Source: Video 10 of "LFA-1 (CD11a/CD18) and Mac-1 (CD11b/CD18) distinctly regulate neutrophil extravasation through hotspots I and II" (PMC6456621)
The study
The authors use two-photon intravital microscopy of the cremaster muscle in live, anaesthetised mice to follow neutrophils leaving blood vessels, and to examine the integrins LFA-1 (CD11a/CD18) and Mac-1 (CD11b/CD18) during this process.

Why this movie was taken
It looks at LFA-1 in a late step of neutrophil exit. The mouse is an LFA-1 FRET knock-in (CD11a-mYFP/CD18-mCFP), and the tissue was superfused with the bacterial attractant fMLP. Top left: CD18-mCFP (cyan). Top right: CD11a-mYFP (yellow). Bottom left: endothelial borders, Alexa 594 anti-CD31 (red). Bottom right: CFP/YFP ratio in a rainbow scale. CD31 red also appears in the other panels, so red there is not always ratio. The ratio reports the relative distance between the two integrin tails, read as LFA-1 conformation (affinity). No colour bar is shown, and the vessel lumen is not labelled. Frames are 30 s apart; the clock (h:min:s) runs from 0 to 20 min 30 s. Scale bar 10 µm.

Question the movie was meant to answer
How do neutrophil shape and position change over time, and does the CFP/YFP ratio differ between parts of a cell or over time?

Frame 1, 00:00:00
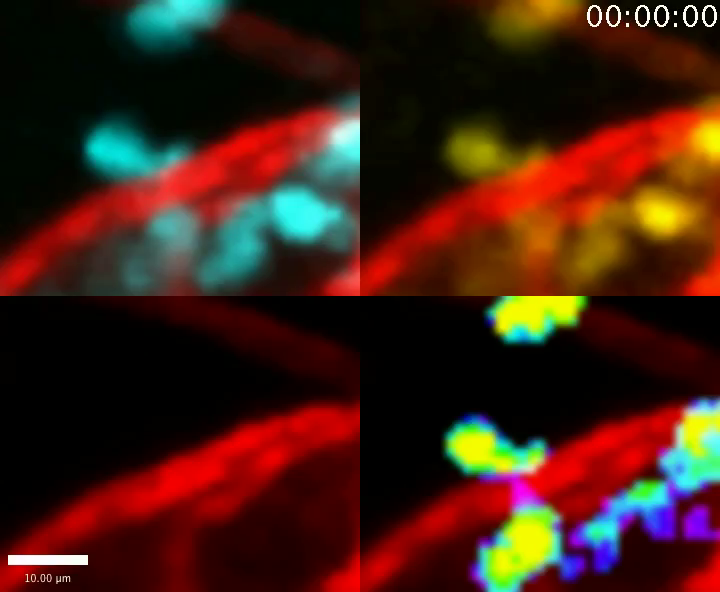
Neutrophils are leaving a blood vessel in living cremaster muscle, drawn by fMLP. In venules they normally arrest on the endothelium, crawl to a junction, squeeze through and then detach from the basal side. LFA-1 (CD11a/CD18) binds endothelial ICAM-1; activation separates its two tails, which should lower FRET and raise CFP/YFP. The experiment asks whether that conformation differs along a cell as it finishes exiting.

CD31 marks the vessel wall as a thick diagonal band. The crowded side is probably the lumen, and the emptier side the tissue. One neutrophil is apparently in late exit: its rounded body lies on the tissue side, while a narrow extension still touches the endothelium, probably its trailing end. Another cell sits directly across the wall, near a faint CD31 strand that may be an endothelial border. A thin ratio signal bridges the two, but one still frame cannot show whether they are connected or merely overlap.

LFA-1 state already varies between cells. The exiting body and the cell opposite share similar ratios, whereas the brightest presumed intraluminal cell, rich in CD11a-mYFP, falls elsewhere on the scale. Without a colour bar I cannot assign affinity, and ratios at dim edges and over CD31 are less reliable.

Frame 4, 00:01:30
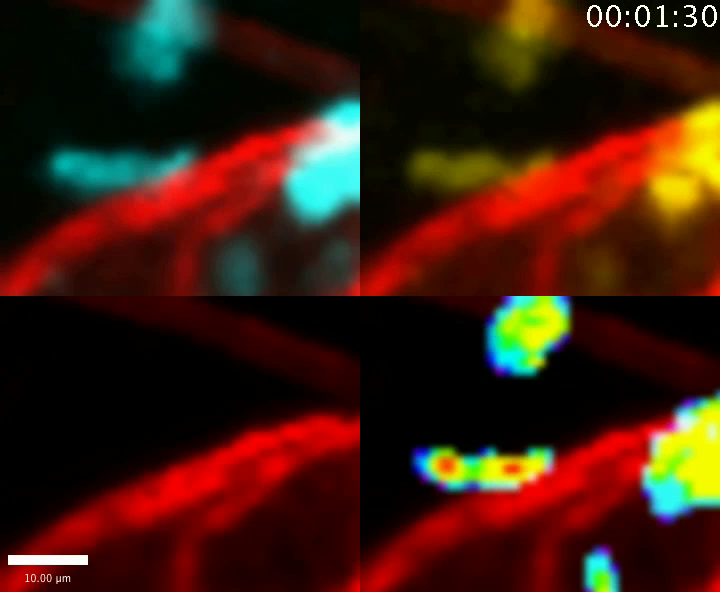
The exiting neutrophil is pulling away from the venule while its rear stays held there. Its front advances about 4-5 µm into the tissue, but its tail remains at the same place on the CD31-marked wall, so the cell lengthens from roughly 13 to 18 µm. Most of the change comes in the last 30 s, when the rounded body thins into an even rod. Forward actin-driven protrusion is probably outpacing release of the rear adhesion; LFA-1 could be part of that tether, though the movie does not test this.

LFA-1 conformation becomes uneven along the cell. A ratio focus, probably at the high end of the scale, appears in the body first, and a second then joins it near the wall-side end. The second has lasted only one frame and lies close to CD31 signal, so rear activation is tentative.

The bridge to the cell opposite vanished within 30 s and that cell moved independently, favouring overlap over a physical connection. Other presumed luminal neutrophils rearrange quickly while this tail holds.

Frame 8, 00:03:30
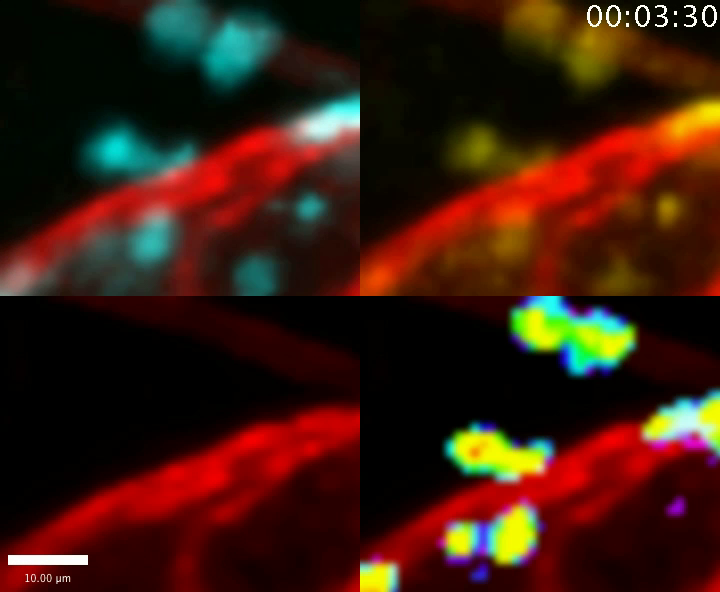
The exiting neutrophil fails to break free: its front collapses back toward the venule while its rear stays held at the same point on the CD31-marked wall. It remains about 17 µm long for another 30 s, shortens within the next 30 s to a compact body of roughly 9 µm, then settles at about 13 µm, with a rounded body and a short tail. Probably the leading protrusion lost its grip in the tissue and actomyosin contraction, still anchored at the rear, pulled the body back. A front tilting out of the optical plane could mimic part of this.

The earlier suggestion of rear LFA-1 activation is not supported, as both ratio foci were gone 30 s later. Single foci reappear in the body, but briefly, and once simultaneously in another tissue-side cell, so they may be noise.

Presumed luminal neutrophils change position almost every frame, unlike this rear. A second tissue-side neutrophil now lies beside the distant one.

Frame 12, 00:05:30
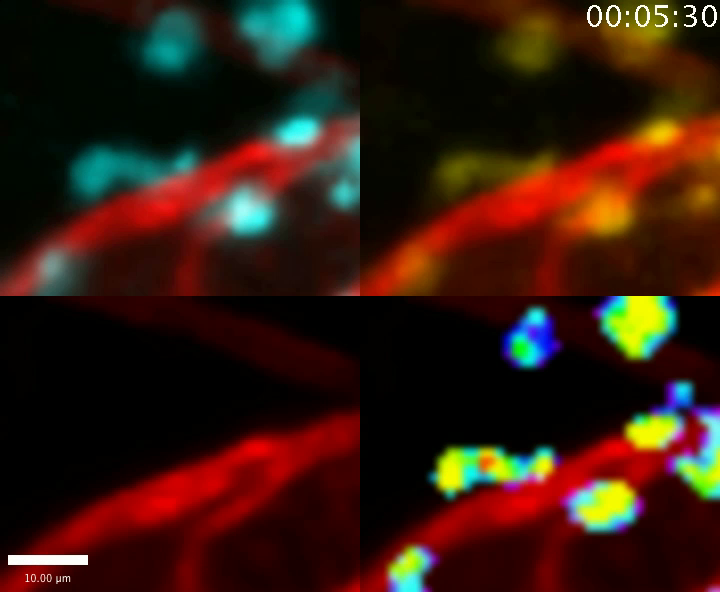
The exiting neutrophil tries again without freeing itself: its front re-extends while its rear stays at the same site on the CD31-marked wall. The body lengthens from about 14 to 16 µm within the first minute, then hardly advances; its leading lobe ends nearer the wall, arching the cell alongside it. Protrusion is probably working again, but a rear adhesion or the wall's outer layers still restrain it.

LFA-1 conformation shows no lasting front-rear pattern. A ratio focus spreads through the body, shifts toward the rear at 4:30, disappears, then returns mid-body. Similar foci flash in two other neutrophils, and a distant tissue-side cell's ratio drops as its signal dims, so noise or focus may explain much of this.

A presumed luminal neutrophil briefly abuts the exiting cell across the wall. By 4:30 that place is empty and one sits about 11 µm along, where it stays for a minute; it may be the same cell crawling, then arresting.

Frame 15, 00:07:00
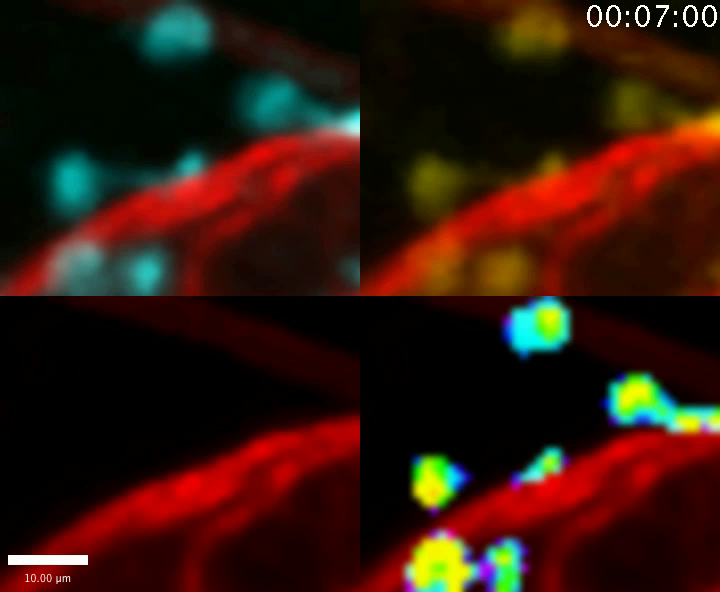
The exiting neutrophil's body now escapes into the tissue while its rear stays on the CD31-marked wall, drawing the middle of the cell into a thin tether. Length is still about 16 µm at 6:00, jumps to about 19 µm by 6:30, then barely changes. Most cell content is now in a rounded front, leaving a small terminal knob at the wall. The front probably pulls hard enough to move the body, but the rear adhesion has not released. The ratio map shows two pieces, but faint CD18-mCFP still joins them, so the cell has not visibly broken.

A high-ratio focus reaches the rear as stretching begins, shrinks at 6:30 and is gone by 7:00. This could be brief LFA-1 activation under load, but the body also flares at 6:30, and the unattached distant cell's ratio fluctuates too.

Farther along the wall, another neutrophil probably finishes crossing. A cell overlaps the CD31-marked wall there at 5:30; at 6:00 one lies along the wall's tissue face, and by 7:00 it has rounded up with a tail reaching back to the endothelium, perhaps a second delayed detachment. The luminal neutrophil that had paused is gone by 6:00.

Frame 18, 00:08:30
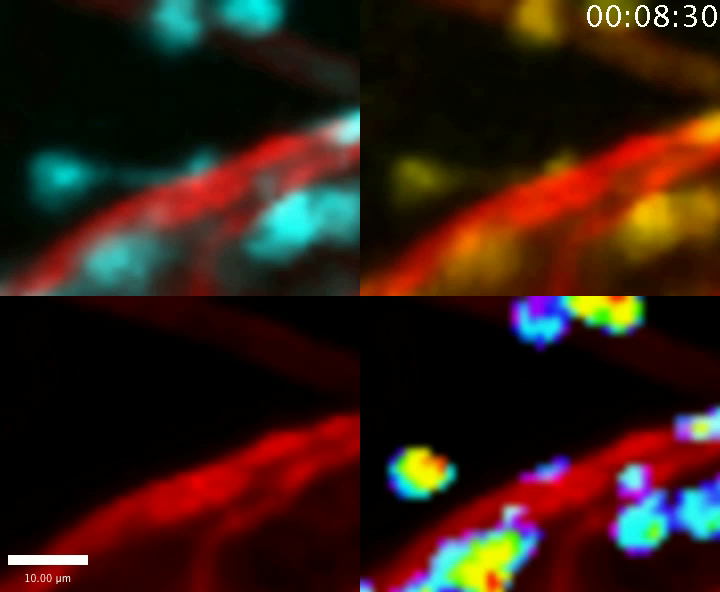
The exiting neutrophil keeps pulling away, but its rear adhesion still does not let go. The body moves about 2.5 µm farther from the knob over 90 s, while the small knob stays at the same place on the wall, so the cell reaches roughly 23 µm. By 8:30 the body tapers toward the thin CD18-mCFP tether, as expected of a cell under tension.

The neighbour that appeared on the wall's tissue face at 6:00, in contrast, releases within 30 s. Its tail is gone by 7:30, and it travels at least 11-12 µm in 90 s, past the distant cell. Detachment is therefore possible here, and the first cell's delay is probably a local failure of rear release. LFA-1-rich material remains where that tail met the wall, either a separate cell or a remnant.

The tethered rear shows a high ratio at 7:30, but luminal-side neutrophil signal overlaps it then and is gone by 8:00. By 8:30 the dim rear reads apparently lower than the body, which does not support sustained rear activation.

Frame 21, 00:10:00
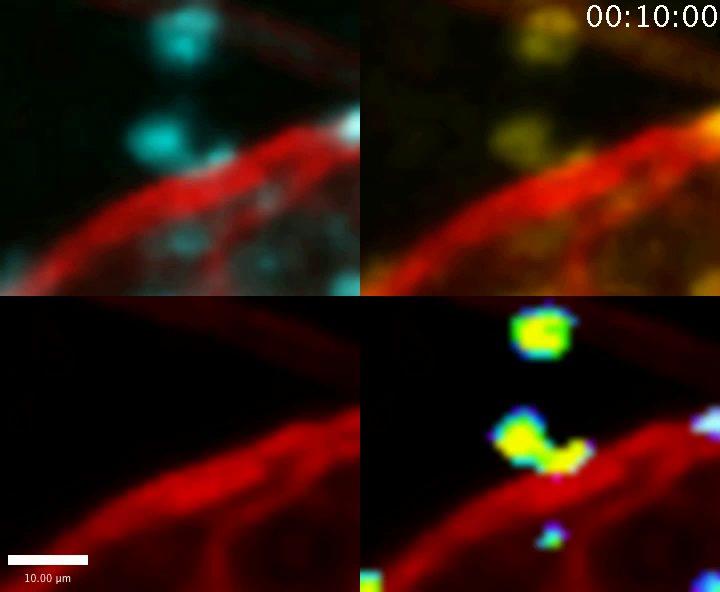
The exiting neutrophil fails to break free a second time, and its body is drawn back to the anchored rear. At 9:00 the cell spans about 24 µm, its rounded body centred about 18 µm from the knob and joined to it by a faint tether. By 9:30 the body has lengthened toward the wall as its content flows rearward, and within another 30 s its front retreats about 9 µm, leaving a cell only about 14 µm long. The small rear knob stays on the same stretch of CD31-marked wall, so the tether was intact and the rear adhesion outlasted the front's hold. Actomyosin contraction or elastic recoil probably drove the return.

The rear's low ratio at 8:30 was momentary: it rises at 9:00, 9:30 and 10:00, now without obvious luminal overlap. That revives the possibility of rear LFA-1 activation, but the rear rises little if at all above the body's level, it is small and lies against CD31 signal that also enters this panel, and an untethered cell flares too.

Most presumed luminal neutrophils have left this stretch by 10:00.

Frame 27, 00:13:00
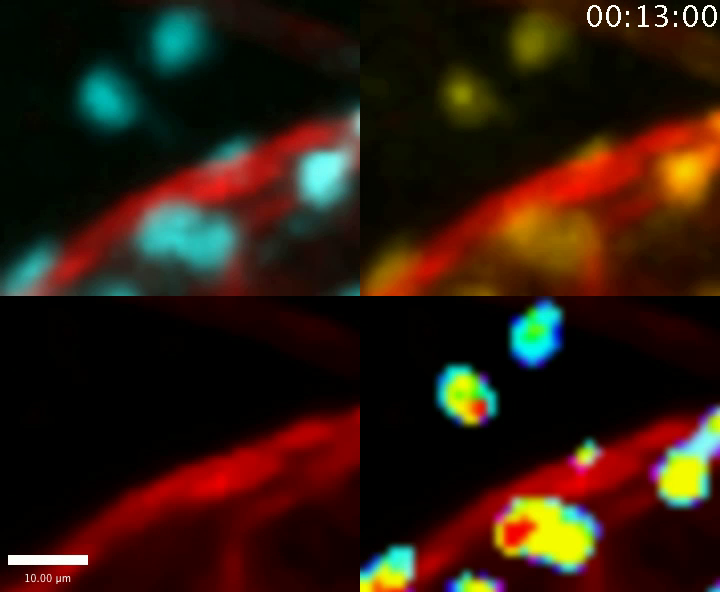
The neutrophil's body leaves the wall a third time, now perhaps separating from the rear piece that never released. It stretches tissue-ward at 10:30, rounds up on a thin tether by 11:00 with its centre about 10 µm from the knob, and by 13:00 lies about 17 µm from it. The knob still sits at the same site on the CD31-marked wall. A faint CD18-mCFP tail points wallward from the body but fades several micrometres short of the knob. Either the tether has snapped, leaving an LFA-1-bearing remnant, or it is too thin to detect; a further recoil would show it is intact.

The body abuts the distant neutrophil from 11:30 to 12:30, then separates from it, so this was transient contact.

The knob's ratio falls below the body's from 11:00 to 12:00 and only partly recovers, weakening the idea of sustained rear activation. High-ratio foci appear instead in the body, including beside its tail at 13:00, but also in presumed luminal cells.

Luminal neutrophils return; one stays within about 3 µm from 11:00, suggesting arrest.

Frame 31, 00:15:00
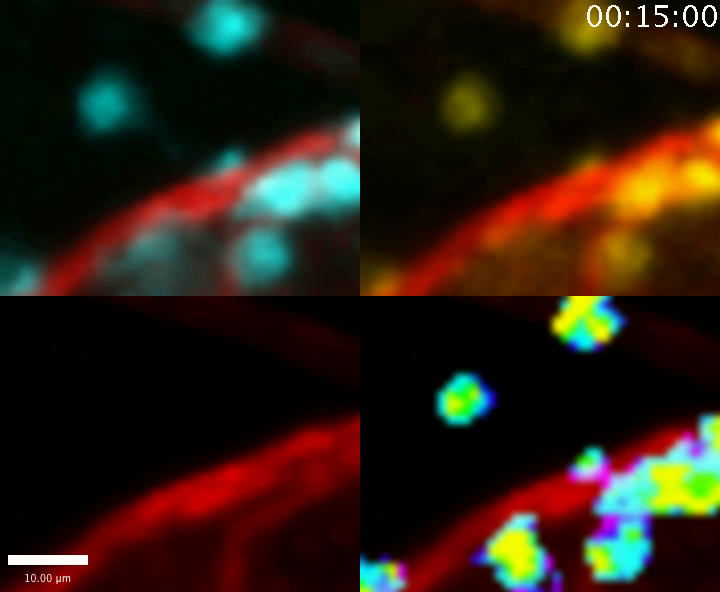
The exiting neutrophil gains a little ground and then loses it. Its body reaches about 19 µm from the wall-side knob at 13:30, then slides back to about 17 µm by 15:00, while the knob keeps its place on the CD31-marked wall. The body's faint CD18-mCFP tail persists and at 14:00 can be followed to within about 3 µm of the knob's edge. A slow slide toward the anchor, with the tail still pointing at it, favours a very thin, intact tether over the break I suggested, and the neighbour lost its tail within 30 s of release; a gap in the signal remains, however, and the body could also simply have wandered back. The distant, untethered neutrophil moves about 6-7 µm along the venule rather than away from it, so cells here can still migrate.

LFA-1's ratio focus in the body fades after 13:30, and body and knob both read lower by 15:00, which argues against activation confined to the rear. The distant cell's ratio rises instead, and luminal-side signal now touches the knob, making its late values less reliable.

Two presumed luminal neutrophils that appeared as one mass separate by 13:30, and another joins the arrested cell by 14:30.

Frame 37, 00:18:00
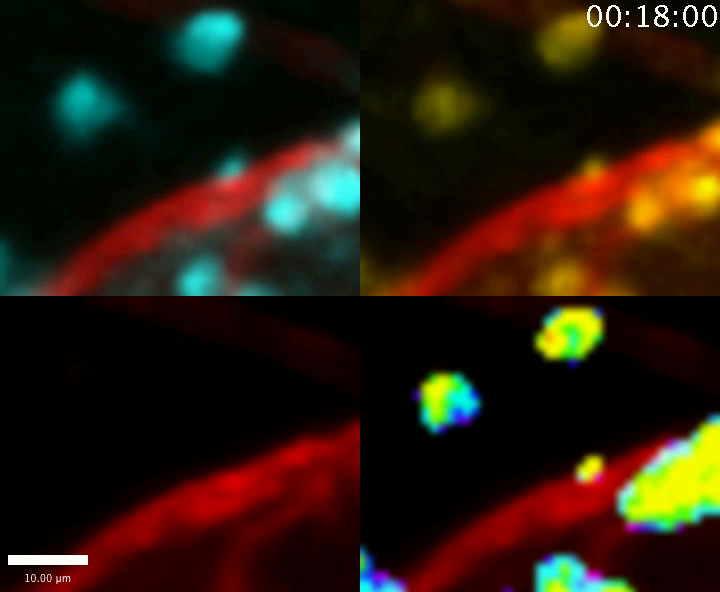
The exiting neutrophil's tether probably breaks between 15:30 and 16:00, leaving a small LFA-1-bearing remnant on the venule. At 15:30 faint CD18-mCFP and CD11a-mYFP bridge almost the whole gap between body and knob, with a brighter bead roughly midway. At 16:00 that bridge is gone, even though the body has slid to its closest point, about 16 µm from the knob. At 16:30 a lone bead lies in the gap; by 17:00 one sits at the tip of a short tail on the body, which thickens by 17:30 and is only a stub at 18:00, perhaps the broken end drawn back in. Only after the bridge is lost does the body move out, from about 16 to 20 µm in two minutes, while the knob stays on the wall and looks somewhat smaller. A break fits this order best, though a tether leaving the focal plane could look similar.

LFA-1 conformation still has no stable polarity. The knob's ratio swings between frames and ends high at 18:00 without luminal overlap, while the body flares at 15:30 and 17:30, then reads low on its tail side. One frame of a small remnant cannot establish rear activation.

Presumed luminal neutrophils come and go, but a cluster persists along the wall, suggesting sustained adhesion there.

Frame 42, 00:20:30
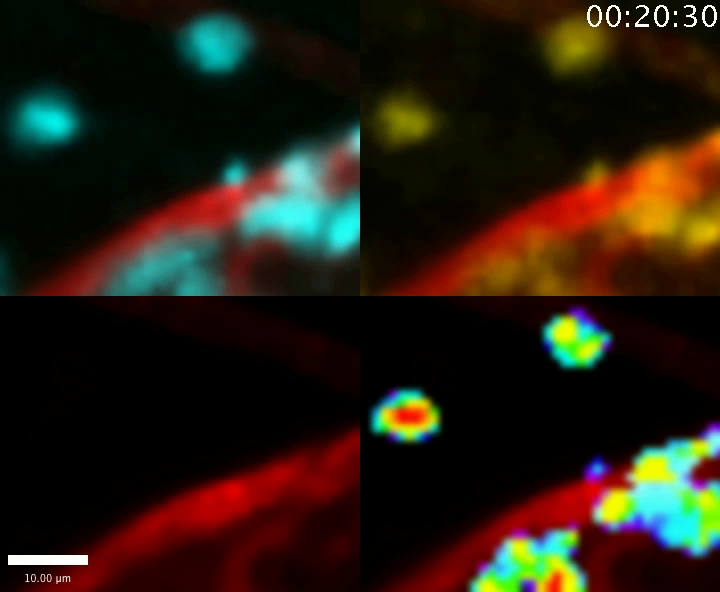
The exiting neutrophil has very probably left, with a small LFA-1-bearing remnant still on the venule. Its CD18-mCFP tail was not finished at 18:00: it lengthens again by 19:00, its tip about 11 µm from the body's centre, but it curves and ends roughly 8 µm short of the knob's edge, more like a slack, free uropod than a loaded tether. The tail then shortens and is gone by 20:30, probably drawn in by actomyosin. The compact body ends about 24-25 µm from the knob, well beyond the roughly 18 µm from which it recoiled earlier, and this time no recoil is seen.

The remnant's high ratio at 18:00 lasted one frame; it then reads mostly low, so sustained rear activation of LFA-1 remains unsupported. The body flares at 18:30 and strongly at 20:30, but another presumed luminal neutrophil does too, so this last focus cannot be tied to detachment.

Luminal neutrophils keep arriving, and from 19:30 one overlaps the CD31-marked wall, perhaps beginning its own exit.

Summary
Neutrophils leave venules by adhering, crossing the wall, then pushing the front forward while the rear lets go; delayed rear detachment with marked stretching is known from other intravital work (PMC10431918). Here protrusion repeatedly outran rear release. At 0:00 one neutrophil already lay on the presumed tissue side, its rear touching the CD31-marked wall. It stretched to about 18 µm by 1:30, collapsed to about 9 µm at 2:30, then re-extended. By 9:00 a rounded body hung from a wall-bound knob by a thin CD18-mCFP tether, about 24 µm in all, and by 10:00 it had recoiled to about 14 µm, so the tether was still intact. The body left again from 10:30, slid back slightly from 13:30 to 16:00, and the last faint bridge to the knob, seen at 15:30, was gone at 16:00. The body then moved out, and by 20:30 it lay about 24-25 µm from the knob, tailless and without recoil, while the knob remained. Actomyosin contraction and failed rear de-adhesion probably drove these cycles. A neighbour that reached the wall's tissue face by 6:00 lost its tail by 7:30, while presumed luminal neutrophils kept arriving and leaving.

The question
The movie answers the shape and position part clearly: the cell elongates, recoils, tethers and very probably separates (0:00, 2:30, 9:00, 10:00, 16:00, 20:30). The ratio part is answered only partly. The CFP/YFP ratio varies within the cell and over time, but without stable polarity. The rear reads above the body at 6:00-6:30 as stretching begins, below it at 8:30 and 11:00-12:00, near it at 9:00-10:00, and the remnant is low at 20:30 while the body centre flares. The rear is small and overlies CD31, untethered neutrophils also fluctuate, and in them brighter parts read higher, so part of the pattern may follow signal strength. Those comparison cells also lie near a second, dim CD31-marked vessel. Sustained rear LFA-1 activation is therefore not shown, and one cell cannot link conformation to release.

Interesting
First, the neutrophil leaves an LFA-1-bearing remnant that stays with its CD31-marked site. In chemotaxis chambers, stretched neutrophil uropods can detach as vesicle trails (PMC7806483), so this may be one. It could mark the exit route or affect junction resealing. I am confident it persists, fairly confident it was severed near 16:00, less so where it sits in the wall. Membrane dye, basement-membrane labelling and thinner z-sections would test this.

Second, the body recoils twice. The tether may store elastic force, or myosin may contract against an anchored rear; neutrophils can also probe and withdraw at the pericyte layer, more so without GPR84 (PMC13694715), and pericytes are unlabelled here. The recoil at 10:00 is convincing, while its cause is a guess. Laser-cutting the tether, or inhibiting myosin II or ROCK, could separate these, as could LFA-1 or Mac-1 blockade for the anchor.

Third, release differs between neighbours, and luminal neutrophils gather near the remnant by 20:30, one overlapping the wall. Local ligand or wall structure might hold rears and attract followers. Confidence is low, because chance clustering is possible. Mapping many exits against ICAM-1 and pericytes, compared with randomised positions, would test it.

